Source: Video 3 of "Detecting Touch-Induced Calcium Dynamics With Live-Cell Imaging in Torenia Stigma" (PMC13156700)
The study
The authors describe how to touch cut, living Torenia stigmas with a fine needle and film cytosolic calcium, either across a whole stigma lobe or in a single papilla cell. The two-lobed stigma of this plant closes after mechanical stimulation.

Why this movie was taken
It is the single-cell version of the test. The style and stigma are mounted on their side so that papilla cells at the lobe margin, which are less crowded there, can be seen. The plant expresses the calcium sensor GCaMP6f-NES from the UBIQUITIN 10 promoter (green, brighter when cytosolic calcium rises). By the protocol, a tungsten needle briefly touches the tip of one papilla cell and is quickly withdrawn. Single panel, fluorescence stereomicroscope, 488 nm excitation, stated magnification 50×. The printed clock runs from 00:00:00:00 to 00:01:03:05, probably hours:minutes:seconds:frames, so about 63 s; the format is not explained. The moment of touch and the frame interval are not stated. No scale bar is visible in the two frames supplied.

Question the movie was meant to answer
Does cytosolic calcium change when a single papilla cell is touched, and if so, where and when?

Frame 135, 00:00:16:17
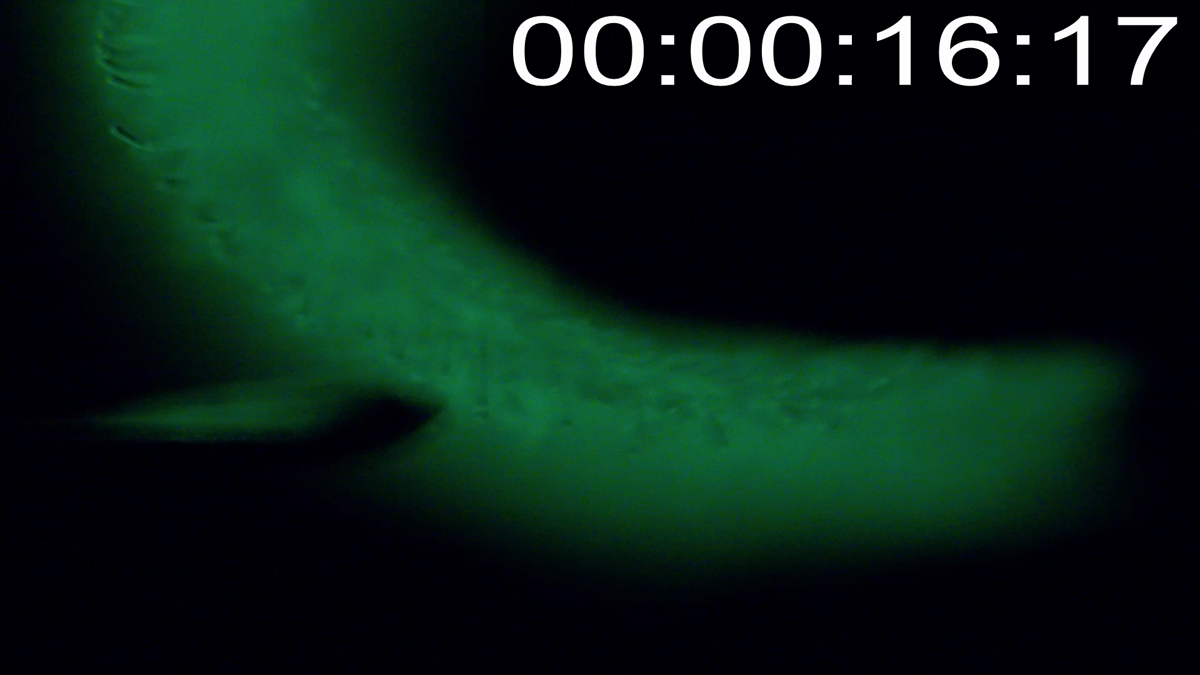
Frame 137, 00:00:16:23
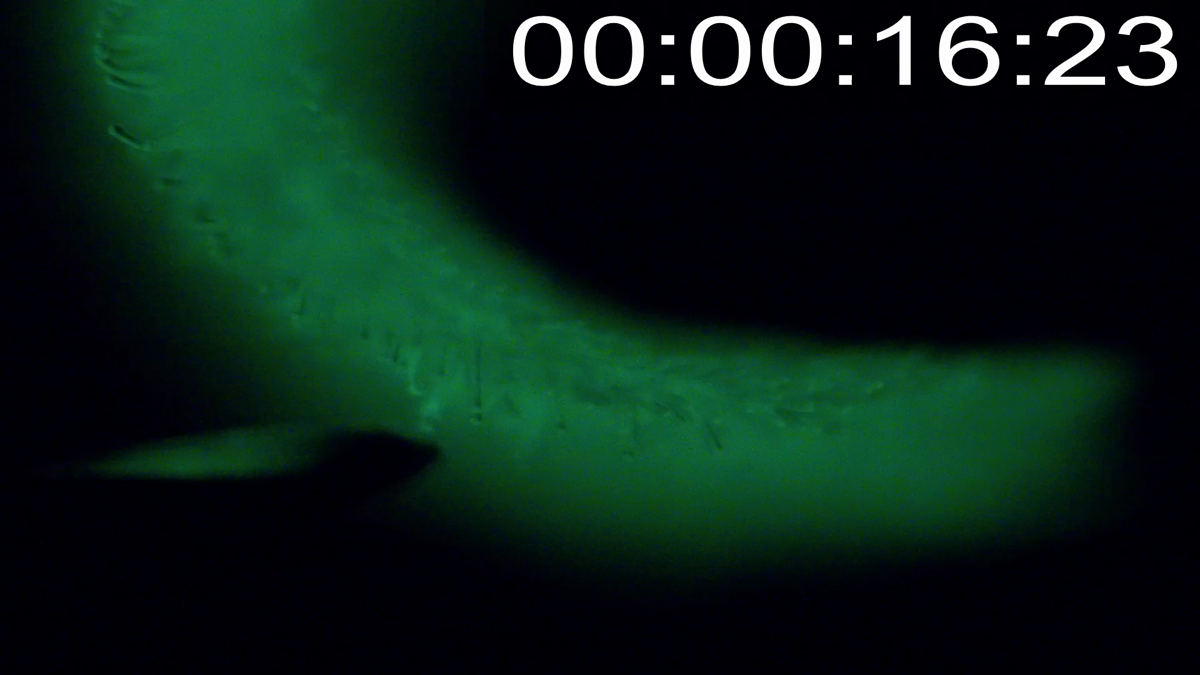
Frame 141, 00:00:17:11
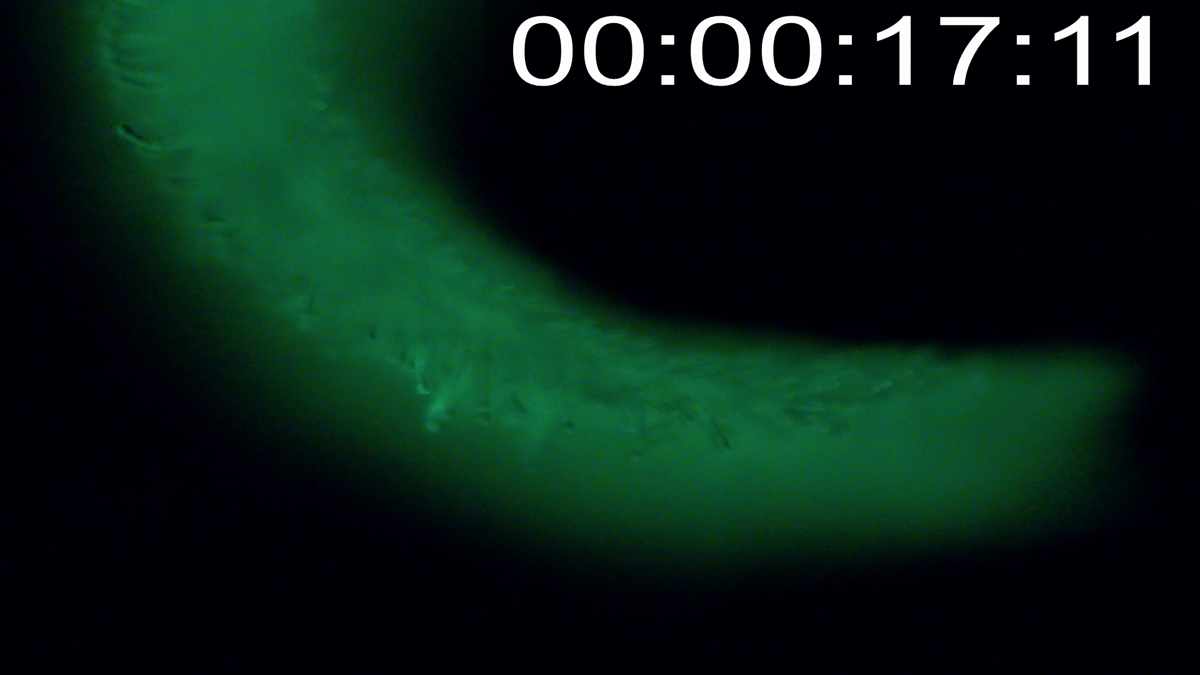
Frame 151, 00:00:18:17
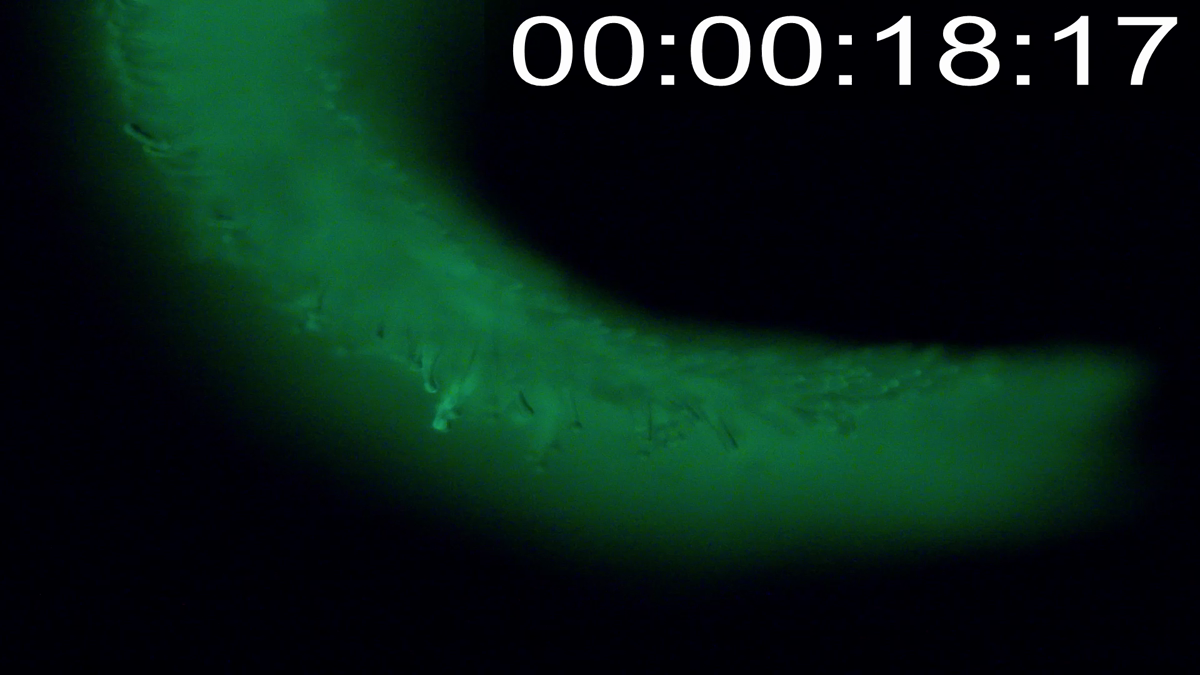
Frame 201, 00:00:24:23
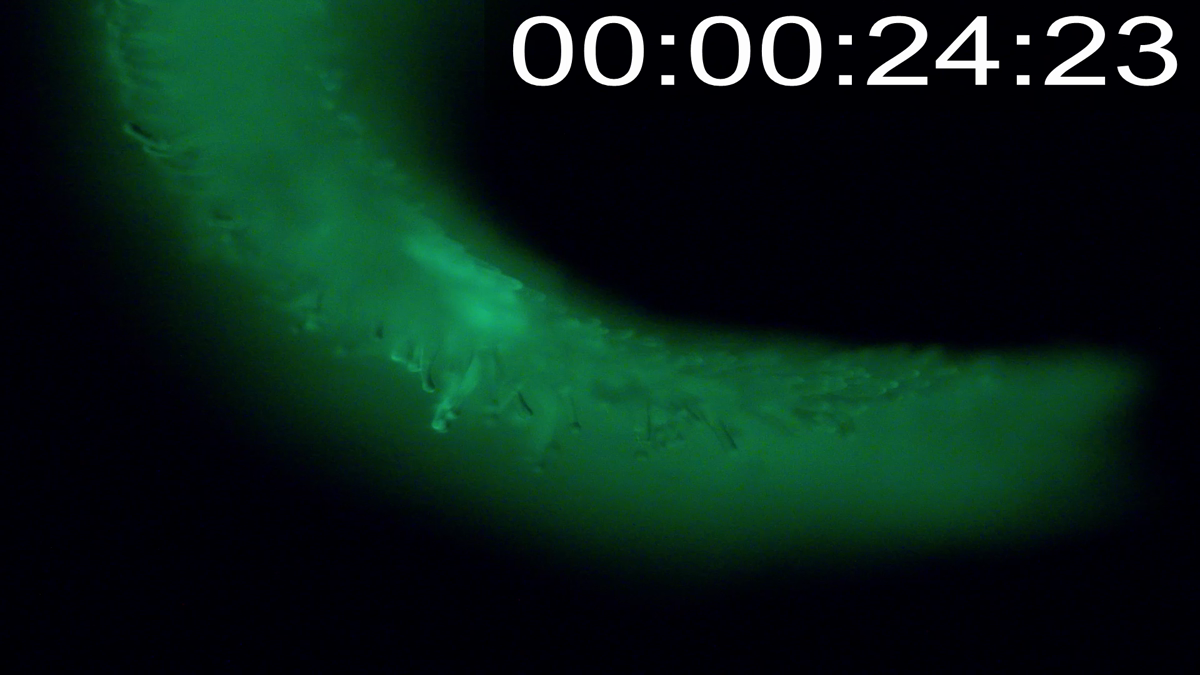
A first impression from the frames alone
The lobe signal spreads back toward the contact side, and the tissue nearest the papillae responds last. Seen: frame 160 shows the bright papillae and a separate bright zone at the opposite margin with a dimmer gap between. By frames 188-217 the compact patch dominates and the gap has partly filled. Measured in the notes: the margin peaks near 26 s, the patch near 27-28 s and the tissue nearest the papillae near 29-31 s. Inference: there are two foci, one in the papillae and one deep or far, and the wave through the lobe runs from the far one. This is the reverse of the expected order of touched cell, then neighbours, then distant tissue. A deep layer conducting first and reaching the surface later could also give this order in projection.

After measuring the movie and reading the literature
Stigma calcium wave starts away from touch point
In one recording of one Torenia stigma, a needle touch to hair cells on one edge was followed within about a quarter of a second by a faint streak and spot further across the lobe, and a slower calcium wave then spread outwards from near that spot, reaching the tissue beside the touched cells among the last.

This rests on one touch in one stigma. No repeat was available: Video 2 shows a whole lobe bending and lighting within a few frames, so it cannot test the order. Depth could not be tested either. Mechanism is therefore untested.

The reader saw something real. After the needle touched papillae at one edge of the lobe, the strongest calcium rise appeared near the opposite edge, with a dim gap that filled later. After correcting a 16-pixel movement of the sample, the patch crosses a fixed rise at frame 153 and tissue beneath the papilla base at frame 177, three seconds later; the order holds with all three baselines. Glare would copy the patch without delay, but the sub-base trace fits best at a lag of about 20 frames, and neighbouring papillae brighten late. The quoted peak times should be dropped, because a one-frame step at frame 253, apparently from video compression, distorts them.

The interpretation needs changing. The contacted papillae glow at frames 134-136. At frames 136-137 a faint streak, parallel to the papilla shafts, and a spot near its far end also brighten. None of 72 other positions and none of 126 earlier frames shows so strong a streak. Its lowest stretch, next to the contact, failed the same test, though a bright papilla spoils the comparison there; continuity is not established. Onset over 16,033 pixels follows distance from the spot (0.74-0.83), not from the touched papillae (-0.25 to 0.13). A free search puts the origin within about 10 pixels of the spot for absolute thresholds and half-rise; at 25% of peak it moves to about 35 pixels away, and dim pixels follow distance only weakly. The wave spreads both towards the papillae and along the lobe, at roughly 30-60 µm/s. It is not aimed at the contact.

My preferred reading (about 60%, inferred) is that the streak is a long papilla or a deeper strand whose inner end starts a concentric wave. A touched hair followed by concentric spread is known from Arabidopsis trichomes, and a fast thin route with slow spread from leaf veins. A separate strain-triggered focus (20%) and a deep layer responding first (15%) remain possible. I give a true internal fast line 15%.

Fig. 3B pictures the two bright regions and the filling gap, but the text gives no origin, order or speed. The parent article could not be opened. What is left as new is one example in which the wave's apparent origin lies about 150 µm from the touched cells.

Deciding test: uncompressed, faster, optically sectioned recordings in several stigmas, asking whether the streak is one papilla and whether the focus moves with the touched cell.

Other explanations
A. Separate far focus with no cellular link, for example strain of the opposite flank as the needle moved the sample (20%). For: the patch grows strongly as the 16 px displacement ends; the streak's lowest part is not established. Against: spot and streak are present at f136-137, before most of that displacement; the style region moved by nearly the same amount, so the shift looks largely rigid. Strain during contact itself is not excluded.

B. Deep layer first, surface later, so the lateral order is projection (15%). For: single-plane widefield; the patch is diffuse while papillae are sharp. Against: onset rises smoothly with lateral distance in bright pixels (0.81-0.88). Not excluded.

C. Glare only (4%). For: dim far-left pixels share the patch half-time and dim pixels follow distance weakly. A fine/coarse sharpness measure did not separate patch from papillae (1.90 and 1.85). Against: sub-base lag of about 20 frames; neighbouring papillae brighten late.

D. Codec or motion artefact (1% for the main spread; about 5% for the streak after). It does corrupt peak times.

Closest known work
Nearest opened: PMC8904797 (passages): flicking one Arabidopsis trichome gives a rapid rise at its base, then a concentric wave at 1.0 µm/s. Same: touched hair, then concentric spread. Differs: the centre there is the touched hair; slower.
PMC9586480 (passages): local touch wave 11.8 µm/s; vascular waves 100-500 µm/s followed by slow waves out of veins. Same: fast thin route then slow spread. Differs: leaf, larger scale.
PMC10511701 (passages): touched trichome stalk, base cells, then epidermis.
PMC8857258 (passages): flytrap trigger hair, calcium first in the podium, then the trap.
PMC9663552 (passages): Mimosa touch raises calcium at pulvini.
PMC13156700 (opened): this movie, pictured in Fig. 3B.
PMC12238511: could not be opened.
LEFT AS NEW: only that in this one stigma the lobe wave's apparent origin lies about 95-110 px (roughly 150 µm) from the touched papillae in projection, with an early streak towards it.

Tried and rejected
1. Unregistered traces: sample moves about 16 px.
2. First reader's peak times: frame-253 step.
3. Baseline f143-146 alone: hides the earliest event; pre-touch baseline added.
4. Half-maximum as the only wave map: dim pixels carry patch glare. Absolute thresholds delay dim pixels, so brightness was controlled (partial 0.63-0.73) and relative measures run too: half-rise agrees, 25% rise is weaker.
5. Other bright papilla, tip to base: already bright at the f143 baseline, so no clean front.
6. Sharpness ratio as a depth test: uninformative.
7. First null for the streak returned no values (positions ran off the cropped area); rerun correctly.
8. Video 2 as replicate: no usable order.
9. Searches found no other paper on this order.

